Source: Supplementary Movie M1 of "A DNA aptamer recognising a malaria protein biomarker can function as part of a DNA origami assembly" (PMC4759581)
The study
The authors attach DNA aptamers (short DNA strands that bind one target) against Plasmodium falciparum lactate dehydrogenase (PfLDH), a malaria marker protein, along one edge of a flat rectangular DNA origami, about 90 × 60 nm. They use gel shift assays, atomic force microscopy (AFM) and enzyme assays to test protein binding.

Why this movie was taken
It is one of the high-speed AFM recordings and looks at the PfLDH protein itself. PfLDH is a tetramer of four subunits, about 9 nm across. No cells and no fluorescent label are used: a sharp tip scans the surface, and colour shows height (dark brown low, bright yellow to white high). Single panel; axes in nm, field about 250 × 250 nm. The printed clock runs from 0 to 131 s, about 1 s per frame. The paper does not give the protein concentration for this movie or say whether DNA origami is in the sample.

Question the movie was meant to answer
What do PfLDH particles look like on the surface, and do their number, size, height or position change over time?

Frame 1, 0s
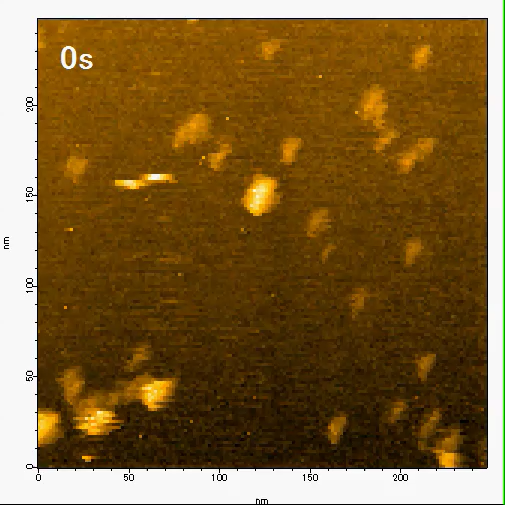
PfLDH is the parasite's lactate dehydrogenase: four subunits form a compact tetramer that reduces pyruvate to lactate and so regenerates the NAD⁺ that blood-stage *Plasmodium* needs to keep glycolysis running. Here the enzyme is out of the cell and presumably held on a flat support such as mica by weak, mostly electrostatic contacts, so what the tip can report is adsorption, mobility and clustering, not catalysis.

At the start, the protein is sparsely adsorbed and falls into two height classes. Roughly twenty separate particles lie on otherwise bare surface. Most are low and about 10 by 15 nm. Five stand clearly taller and reach about 20 nm across: one near the centre, three at the lower left and one at the lower right edge. The tall ones agree in height to within about a tenth, which suggests a single kind of unit rather than clusters of varying size. They may be whole tetramers of about 9 nm widened by the tip, with the low ones partly dissociated or flattened; low tetramers and tall pairs would be the alternative. The overall slope in background height is likely surface tilt, so heights compare best between neighbours.

One tall object appears in only a few scan lines, as expected if a loosely held molecule moved, arrived or left while being scanned. No 90 × 60 nm origami rectangle is recognisable. The coming frames will test which particles stay put.

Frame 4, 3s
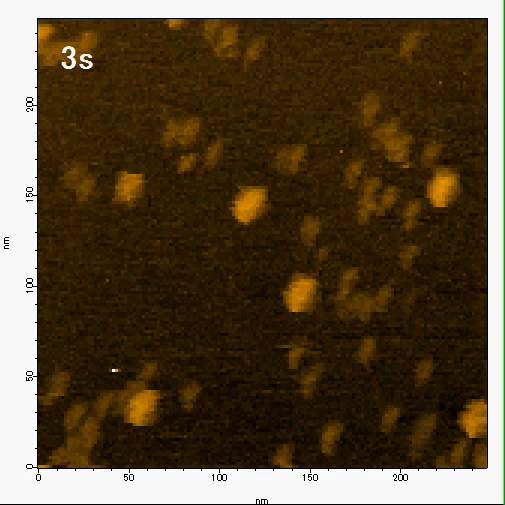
PfLDH is landing from solution, and some of the landed particles appear to come apart. Tall, compact particles of similar size, about 20 nm across, appear on bare ground or over low ones. The object seen as streaks at 0 s is a complete particle by 1 s and stays, so it was arriving or settling.

Other tall particles last only a second or two. One at the lower right of centre shrinks and is replaced by several low pieces, as is one in the lower-left group; another, at the upper right, leaves low material. Low particles become clearly more numerous, and one new low patch resolves into separate pieces.

A tall particle that gives way to several low pieces favours the reading that the tall ones are single tetramers broadened by the tip, and the low ones dissociated subunits or dimers. Surface contact and tip force could both loosen the tetramer, but a tall particle could also hop away; a new one appears about 35 nm from one breakup site. The overall darkening includes the background, so it is not height loss.

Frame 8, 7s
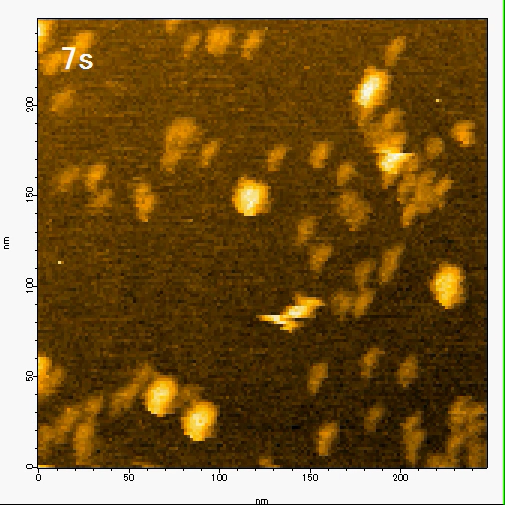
PfLDH keeps landing and then flattening into lower pieces, so the surface gains low protein while the tall form turns over within seconds. The clearest case is the tall particle at the right: it has already lost some height at 4 s relative to its neighbours, then by 5 s a spread of low, touching lobes occupies its place and remains there at 7 s. The tall particle left of centre and the one at the lower right corner are likewise replaced by low pieces by 4 s. Fragments left in place favour breakup over hopping, probably tetramers loosening into dimers or subunits, though the lobes cannot be counted reliably and their shared slant is probably tip shape.

New arrivals first scan as ragged streaks and a second later as whole particles, both on bare ground and beside low protein. The lower-left particle may instead have hopped about 30 nm. Breakup timing varies: the near-central particle survives throughout, while its neighbour, stable to 6 s, is streaked at 7 s, so it is moving or coming apart.

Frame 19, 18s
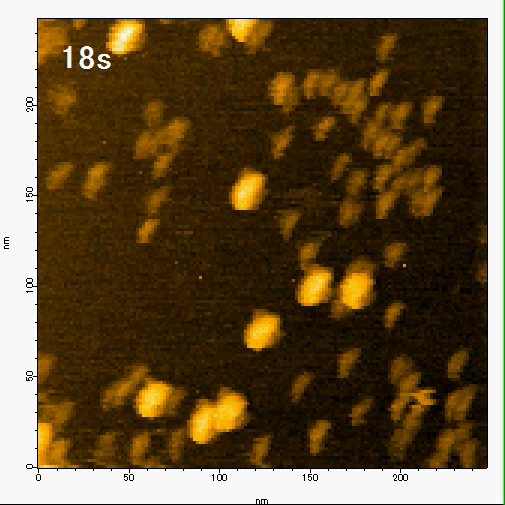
PfLDH's tall form now proves more durable in places. Whole tall particles go from about five at 7 s to about nine at 18 s, although others still collapse. The particle that streaked below the central one is whole by 8 s and persists, so it was shifting and resettling, not breaking up. Another stands to its right by 9 s, turns ragged at 12 to 13 s and is whole again at 14 s. Nearby, tall streaks appear at a new place each second from 7 s, until a ragged particle at 12 s is whole at 13 s; this may be one loosely held molecule wandering until it sticks, though several brief contacts would look alike. A lower-left arrival stays beside an intact neighbour, so contact between tall particles does not force collapse.

Conversion to low protein continues. The upper-right particle gives way to low lobes by 11 s, and one that appears left of it at 8 s lasts to 14 s, loses height at 15 s and is low pieces by 16 s. The lower-right arrival is ragged and low at 18 s. The tall particle at far right instead vanishes by 11 s leaving little in its place, as a tall sliver appears at the field edge about 20 nm away, so it probably hopped.

The low pieces in the upper-right patch also rearrange and separate, suggesting weakly held dimers or subunits, pushed partly by the tip.

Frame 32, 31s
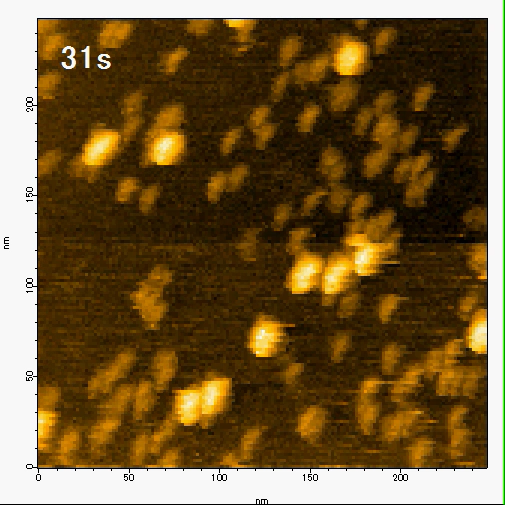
PfLDH now approaches a balance in its tall form, with landing roughly offsetting breakup at about ten whole particles, while low protein keeps building up. The long-lived central particle, which I had used as an example of stability, lasts to 24 s, is smaller and lower at 25 s and is low by 26 s; by 31 s its place holds about two adjoining pieces, suggesting but not proving a tetramer split into dimers. A newcomer on bare ground at left, whole from 23 to 25 s, is cut short during the 26 s scan and is a low patch by 27 s, clear evidence that tall particles become low material.

Arrivals make up for these losses: one near the top by 25 s, two at upper left by 28 s and one at the right edge by 29 s. The particle below centre streaks at 20 s but settles about 10 nm away by 22 s, and the touching lower-left pair blurs together, then resolves again as two, so contact has not fused them. A tall particle above the right-hand pair appears at 25 s. At 28 s a second one stands between it and the pair, both in the same scan, and by 29 s the upper site holds only low material; this favours a new arrival plus a breakup over a single hop. The slow common shift is stage drift, and the background step at 31 s is a scan offset, not protein growth.

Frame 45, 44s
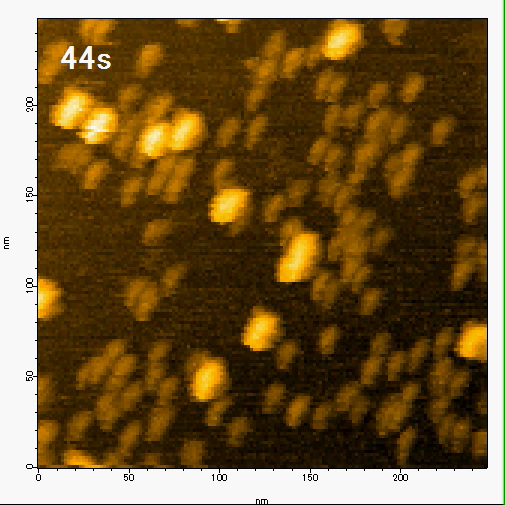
PfLDH's tall form swings rather than holding steady, which qualifies the balance I described at 31 s: losses dominate first, then a cluster of landings restores it. By 32 s the third member of the right-hand trio is gone, with low protein spreading where it sat. The long-lived lower-left pair is down to one tall particle by 34 s, with low pieces alongside. Both fit tetramers loosening into dimers or subunits, so touching a neighbour neither forces nor prevents breakup.

The surviving right-hand pair closes up and from 37 s reads as one elongated object, probably two tetramers packed too tightly to resolve, although loss of one cannot be excluded. The upper-left particle shifts about 20 nm relative to its neighbour and remains tall.

Between 42 and 44 s, whole particles rise from about seven to eleven. Two newcomers touch existing tall ones, hinting at weak attraction. Low protein persists, so delivery from solution is likelier than reassembly. The dim 33 s scan is a display-scale change, not height loss.

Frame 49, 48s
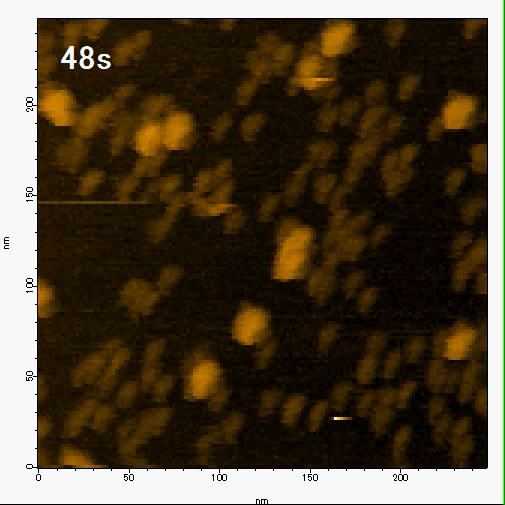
PfLDH exchanges its tall particles about one for one over these four seconds, so the total stays near eleven while their identities change. One of the two touching particles at upper left, streaked at 44 s, is a low patch by 45 s. In that same second a new particle stands whole at upper right, and it persists. Another arrives at 47 s against the particle at the top, but is ragged by 48 s, so it is shifting or starting to come apart.

The clearest loss is the particle left of centre, whole through 47 s. At 48 s a taller edge survives only in its lowest scan lines, with low lobes beyond, so it probably came apart during the scan itself. Some adjoining pieces were already there, so the lobes do not give a subunit count.

The rapid loss at upper left means contact offers no reliable protection, though the left pair and the elongated object persist. The dimming at 48 s also affects stable particles and the background, so it is a display-scale change.

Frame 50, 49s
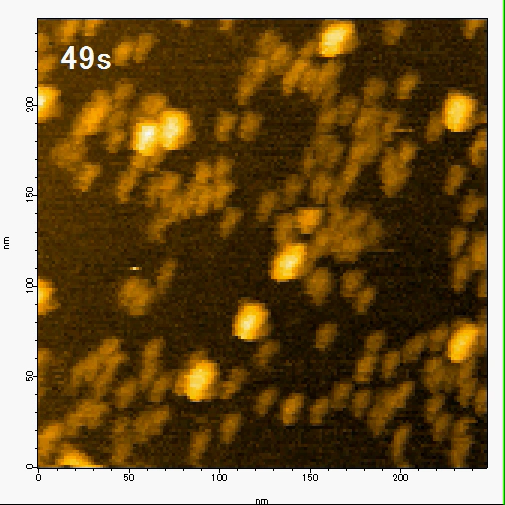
PfLDH loses tall particles this second without any whole newcomer replacing them, so the one-for-one exchange was brief. The elongated central object comes apart at one end: its lower part stays as one compact tall particle of ordinary size, while two lower pieces, one slightly taller than the other, take the place of the rest. This supports my reading at 44 s that it held two unresolved tetramers, and suggests that one has loosened, perhaps into two dimers, while its close-packed partner survived.

The particle that was ragged at the top is now a spread of low lobes, so it was breaking up rather than settling. The one left of centre has also lost its last tall edge, completing the collapse caught at 48 s. The upper-left particle moves several nanometres toward the edge, more than its neighbours, so some tall protein still slides intact. The overall brightening includes the background, so it is a display-scale change, not height gain.

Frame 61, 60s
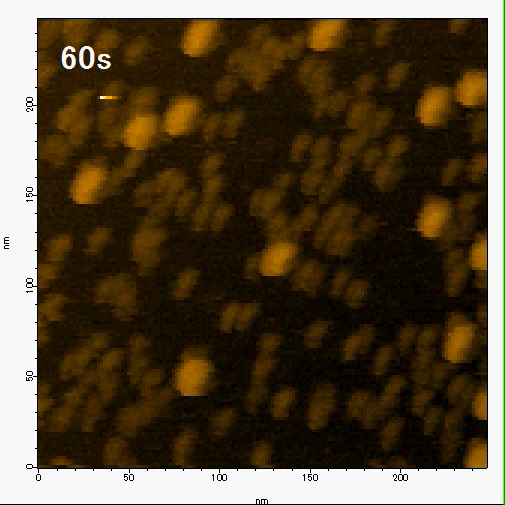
PfLDH landings outpace breakup over these eleven seconds, lifting whole tall particles from about ten to fourteen, counting edges. Newcomers appear at upper left and at the top by 54 s and at right by 58 s, and all are still tall at 60 s. Another lands left of centre at 50 s, loses height at 55 s and is a low patch by 56 s, so lifetimes differ widely between particles that look alike on arrival. The particle on the left edge, tall for many seconds and whole at 59 s, is replaced by low pieces at 60 s.

The particle below centre is cut short during the 50 s scan and is low pieces by 51 s, which mostly read as two adjoining lobes afterwards. Because this ground was nearly bare, it is a cleaner hint of a tetramer splitting into dimers, though still no subunit count.

The touching upper-left pair separates by 56 s with both members tall, so their contact was weak and reversible. Isolated low pieces also appear on bare ground left of centre with no tall precursor seen there; fragments probably wander, or some protein lands already dissociated. The 60 s dimming is display scaling, not height loss.

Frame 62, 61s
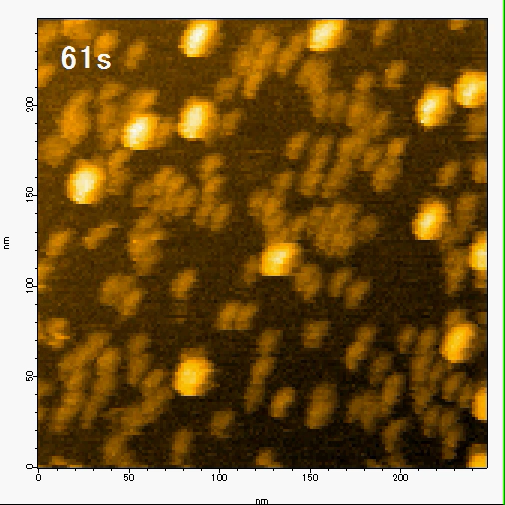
PfLDH's tall form passes this second without any landing or breakup: every whole particle at 60 s is still there at 61 s, so turnover comes in bursts rather than at a steady rate. The right-hand member of the separated upper-left pair slides about 7 nm further from its partner and stays tall, again showing an intact particle, probably a tetramer, moving over the surface. Low material now shows in the widened gap; it may have lain beside the particle or drifted in, so it is not evidence of breakup.

The low protein is more restless. A piece near the left edge disappears, and a ragged one lies about 15 nm below, probably the same fragment having hopped, while the broad patch near the top resolves into separate elongated lobes, consistent with loosely held pieces.

The single-line spike at upper left at 60 s left no tall particle, so it was a fleeting tip contact or passing molecule, and its height probably set that frame's dim display scale.

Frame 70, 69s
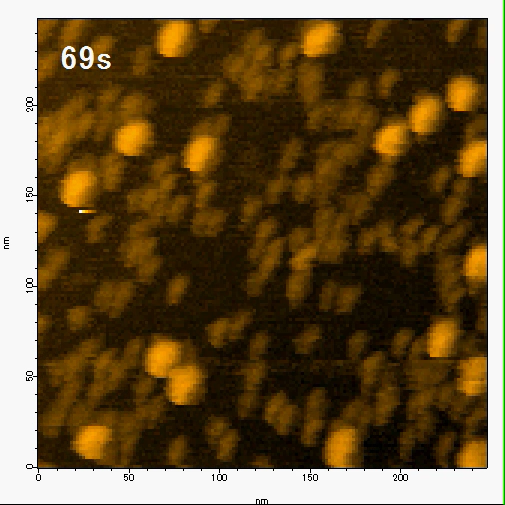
PfLDH lands faster than it breaks up here, lifting whole tall particles from about fourteen to about seventeen, counting edges. Newcomers settle at the far right and bottom edge by 65 s, at lower left by 66 s, and against the long-lived lower particle by 67 s. At 69 s another joins the upper-right pair, making a row of three. Some landings are next to neighbours, others alone, so attraction remains only a hint.

Losses bunch together. The near-central particle is tall to 66 s and low by 67 s, and the one to its right follows, tall to 67 s and low by 68 s, again fitting tetramers loosening into dimers or subunits. A newcomer near the left edge is whole only from 62 to 66 s; it stands at reduced height at 67 s and is low by 68 s, a collapse in steps.

Two particles move intact: the right-hand member of the separated upper-left pair slides roughly 15 nm beyond drift, mostly by 64 s, and the upper-left one at the top shifts about 10 nm after 66 s. Adsorption therefore does not pin the protein. The dimming is display scaling.

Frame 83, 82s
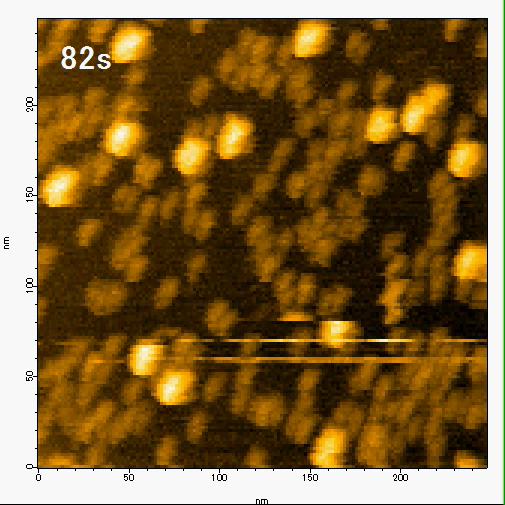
PfLDH breakup and loss outpace landing over this interval, taking whole tall particles from about seventeen to about fourteen, with one more interrupted. The lower-left and one lower-right particle are gone by 71 s, leaving low protein.

Two newcomers flank the touching lower pair, one at 74 s and one at 76 s, and neither stays, although the pair itself survives. The later one is low by 77 s, so joining a cluster does not secure a tetramer. The earlier one is ragged at 78 s, and at 79 s it is cut off partway through the scan: from it, a single streak at full tall height runs about 115 nm across the field to a tall body that was not there before and that stands whole at 80 s. The tip therefore probably dragged an intact particle along one scan line, so some displacement is imposed by imaging rather than by diffusion.

At right, another particle slides and stays tall until 79 s, stands at reduced height at 80 s and is lower still at 81 s, a staged loss in place. At 82 s the dragged particle is again cut off mid-scan, so it remains loosely held; the long streaks may be disturbed tip tracking.

The outer member of the upper-right trio closes against the middle one, and a newcomer lands at upper left by 81 s.

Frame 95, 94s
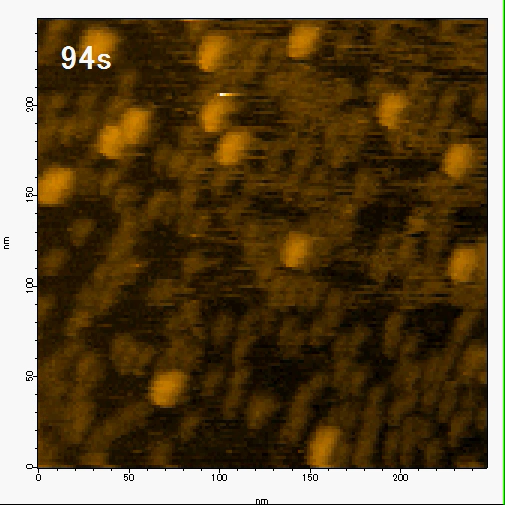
PfLDH exchanges tall particles nearly one for one here, ending at about fourteen whole ones again although several have been replaced. Losses come mostly first. One member of the touching lower pair is gone by 83 s, while its partner stays tall. The upper-right trio loses its outer member by 83 s and its middle one by 86 s, with low protein left there. The remaining member then slides about 10 nm between 90 and 94 s, intact. Left of centre, an established particle closes in on its neighbour by 85 s, and a newcomer lands on that neighbour's other side at 86 s; the established one is ragged by 88 s and low by 89 s.

Arrivals at upper left, at the top and near the centre offset these losses. The central one appears at 84 s about 50 nm from the cut-off particle, but at 83 s only intermediate and low pieces stand in that area, so breakup plus a new landing is likelier than a hop. Another tall particle, at left, lasts a single scan at 90 s: it is cut off where a long streak crosses the field and is gone at 91 s, so the tip probably removed it.

A piece of intermediate height at right lies in a different place in each scan from 91 to 93 s, some 15 to 20 nm apart, perhaps one loosely held, partly dissociated tetramer. Scan noise at 94 s blurs the low protein, so its apparent smoothing is not reliable evidence of loss.

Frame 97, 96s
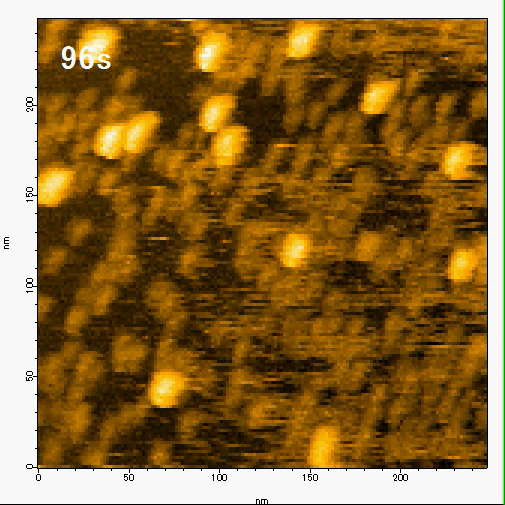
PfLDH's tall form gets through these two seconds without landing or breakup: all fourteen whole particles remain, another quiet spell between bursts of turnover. They are not fixed in place, however. The upper-right particle, already sliding before 94 s, has a flat-cut upper edge at 95 s and by 96 s sits about 10 nm away, whole. It probably jumped during the 95 s scan, so surface contact or the tip can shift an intact particle, presumably a tetramer, without splitting it. The outer member of the upper-left pair also slips about 5 nm around its partner, loosening their contact.

An intermediate-height particle appears right of the central one at 95 s, sharply cut at its lower edge. By 96 s it is gone, and a similar one lies about 20 nm below. A hopping fragment, perhaps a dimer, fits, but so do two separate molecules.

Low lobes resolve again at upper right, supporting noise rather than loss at 94 s; those at lower right now blur. The brightening is display scaling.

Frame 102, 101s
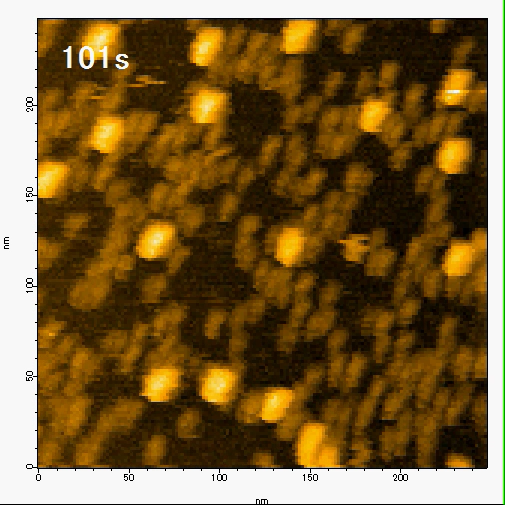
PfLDH loses two tall particles, then gains at least four in a burst of landings, rising from fourteen whole to about sixteen plus one cut by the bottom edge. The outer member of the upper-left pair is caught dropping at 98 s: its first-scanned lines stand at full height and the rest at a lower level. It keeps that intermediate height at 99 s, is smaller and lower at 100 s and is low by 101 s, so its collapse was staged, perhaps a tetramer loosening through a partly dissociated form, with the tip crossing it as the first step occurred. The lower member of the pair near the top is tall to 99 s, ragged at 100 s and low by 101 s; both partners survive.

One newcomer stands near the bottom at 100 s; by 101 s others appear beside it, left of centre and at upper right. The first lands beside a low lobe that remains, and the left-of-centre one on nearly bare ground, favouring delivery from solution over reassembly.

Low pieces resolve clearly once scan noise ends at 98 s, confirming that they had persisted. An intermediate-height piece right of centre keeps shifting and is ragged at 101 s, so it is loosely held.

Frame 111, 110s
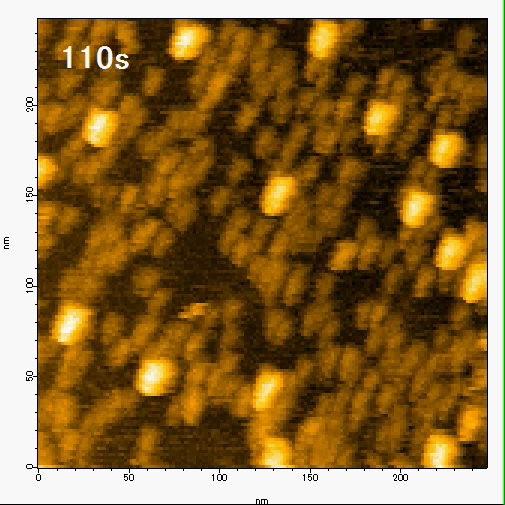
PfLDH breakup runs ahead of landing until 107 s, taking whole tall particles from about seventeen, counting edges, to thirteen; by 110 s new landings or hops restore about fifteen. The newest arrivals prove short-lived: the upper-right one is gone by 102 s and the left-of-centre one shrinks at 106 s before disappearing, while one of the lower group dims at 104 s, holds a reduced height to 106 s and is low by 107 s. The established particle near the top, tall to 104 s, is cut short at 105 s and gone by 106 s. The intermediate stages fit tetramers loosening stepwise, though tip-driven disruption remains possible.

The central particle is smaller at 103 to 104 s, with low lobes beside it, and by 105 s a whole one stands about 20 nm away. The shrinkage favours breakup plus a new landing, but a hop is not excluded. Similarly, a bottom particle is low protein at 109 s as a tall one appears about 20 nm away. Other newcomers stand at the right edge from 104 s and at left and right by 110 s, while one at the top slides about 10 nm intact. The 106 s dimming is display scaling.

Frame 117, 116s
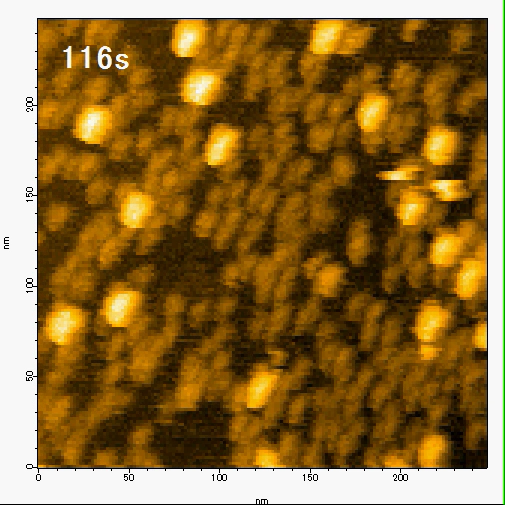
PfLDH lands faster than it breaks up, raising the tall form from about fifteen particles to about eighteen, counting edges. Losses come first: the left-edge particle is gone by 111 s, and the central one is low material at 113 s as a tall particle appears about 50 nm away, so a long hop or breakup plus landing both fit. Newcomers then stand at left and lower right by 114 s, and near the top by 115 s. The lower-left particle, which can be followed as a tall body for at least 80 s, shrinks at 115 s and is low by 116 s, again fitting stepwise dissociation; long survival does not make the tetramer permanent.

The lower-right newcomer is stretched at 115 s, and by 116 s its main body lies about 15 nm away with a small piece near the old site. It probably jumped during scanning, though shedding a fragment is possible. At far right, ragged protein stays unsettled from 114 to 116 s and shifts between sites, so rough arrivals do not always settle within a second. The 112 s dimming accompanies a single-line spike and is display scaling.

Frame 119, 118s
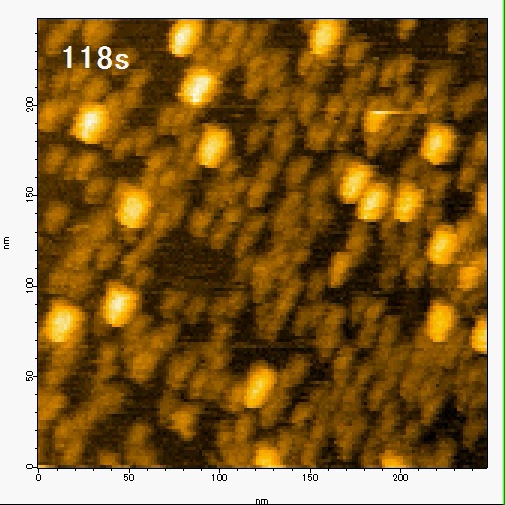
PfLDH roughly balances gains and losses here, holding at about seventeen or eighteen tall particles counting edges. The restless protein at right finally settles. Its streaks give way at 117 s to one ragged tall particle touching an intact neighbour, and by 118 s three whole particles stand in a short row, two of them in contact. Either a loosely held particle hopped about 20 nm and another landed, or the pair shifted together and a newcomer took the vacated place; identical particles cannot be told apart at this scan rate.

Losses look staged again. The upper-right particle shrinks at 117 s and is a low remnant under a streak at 118 s, while one near the right edge drops to intermediate height, both consistent with loosening tetramers. The bottom-edge particle is cut off at 117 s, then gone, so a hop out of view is possible.

The small piece beside the lower-right newcomer vanishes while its main body stays whole, favouring a mid-scan jump over fragment shedding.

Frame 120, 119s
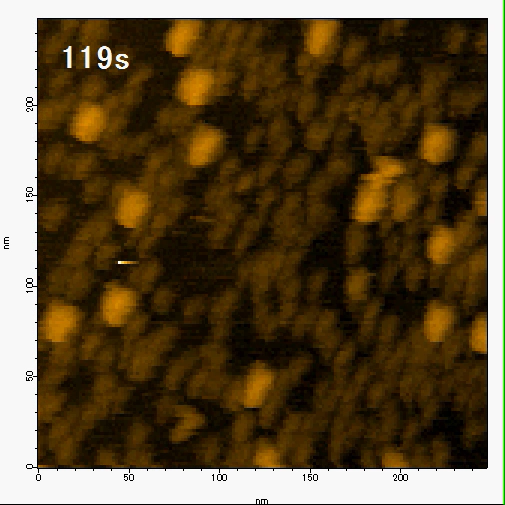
PfLDH loses tall form this second, with no whole newcomer, and the row at right that I called settled at 118 s is coming undone. Its right-hand member drops to a dimmer body at almost the same site. Because its neighbours dim much less, this is real height loss beyond the display scaling set by the single-line spike, and fits a tetramer shedding part of itself in place. The middle member stays tall, but its upper-left partner is gone from that side. A flat-cut, ragged piece now touches the middle one's upper right, so the partner probably slid or jumped about 20 nm mid-scan, or is breaking up.

The two staged losses from 118 s finish as low material: the upper-right remnant and the particle near the right edge. Below the row, a low piece disappears and a similar one lies about 15 nm away, probably a hopping fragment. Elsewhere, tall particles persist, so instability is concentrated at right, where crowding or tip disturbance could contribute.

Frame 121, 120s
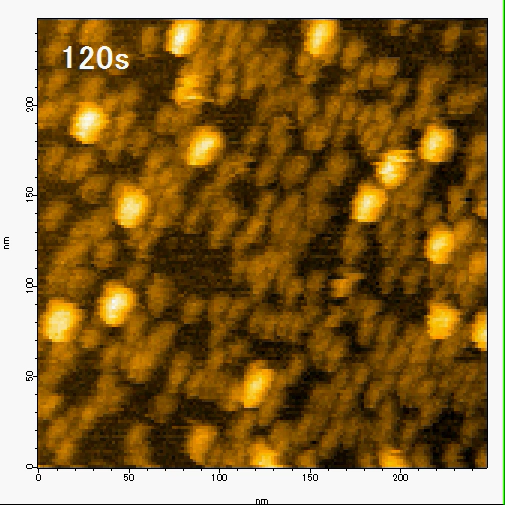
PfLDH settles one uncertainty at right, because the ragged piece there is now a nearly whole tall particle beside the middle member. This favours an intact tetramer having slid or jumped over breakup, though its streaked upper edge suggests it is still loosely held. The right-hand member, dimmed at 119 s, is now only low material. Whole, intermediate and low in successive seconds, it fits a tetramer loosening in stages rather than hopping away in one step.

Instability is not confined to the right. The upper-left particle just below the top one, whole at 119 s, is smaller, dimmer and streaked, so it is moving or starting to come apart. Near the bottom, the notched intermediate-height piece is replaced by a more compact one about 13 nm away, probably the same partly dissociated protein shifting. The low piece below the row turns ragged and moves several nanometres.

Most other tall particles hold their places; the general brightening is display scaling after the spike.

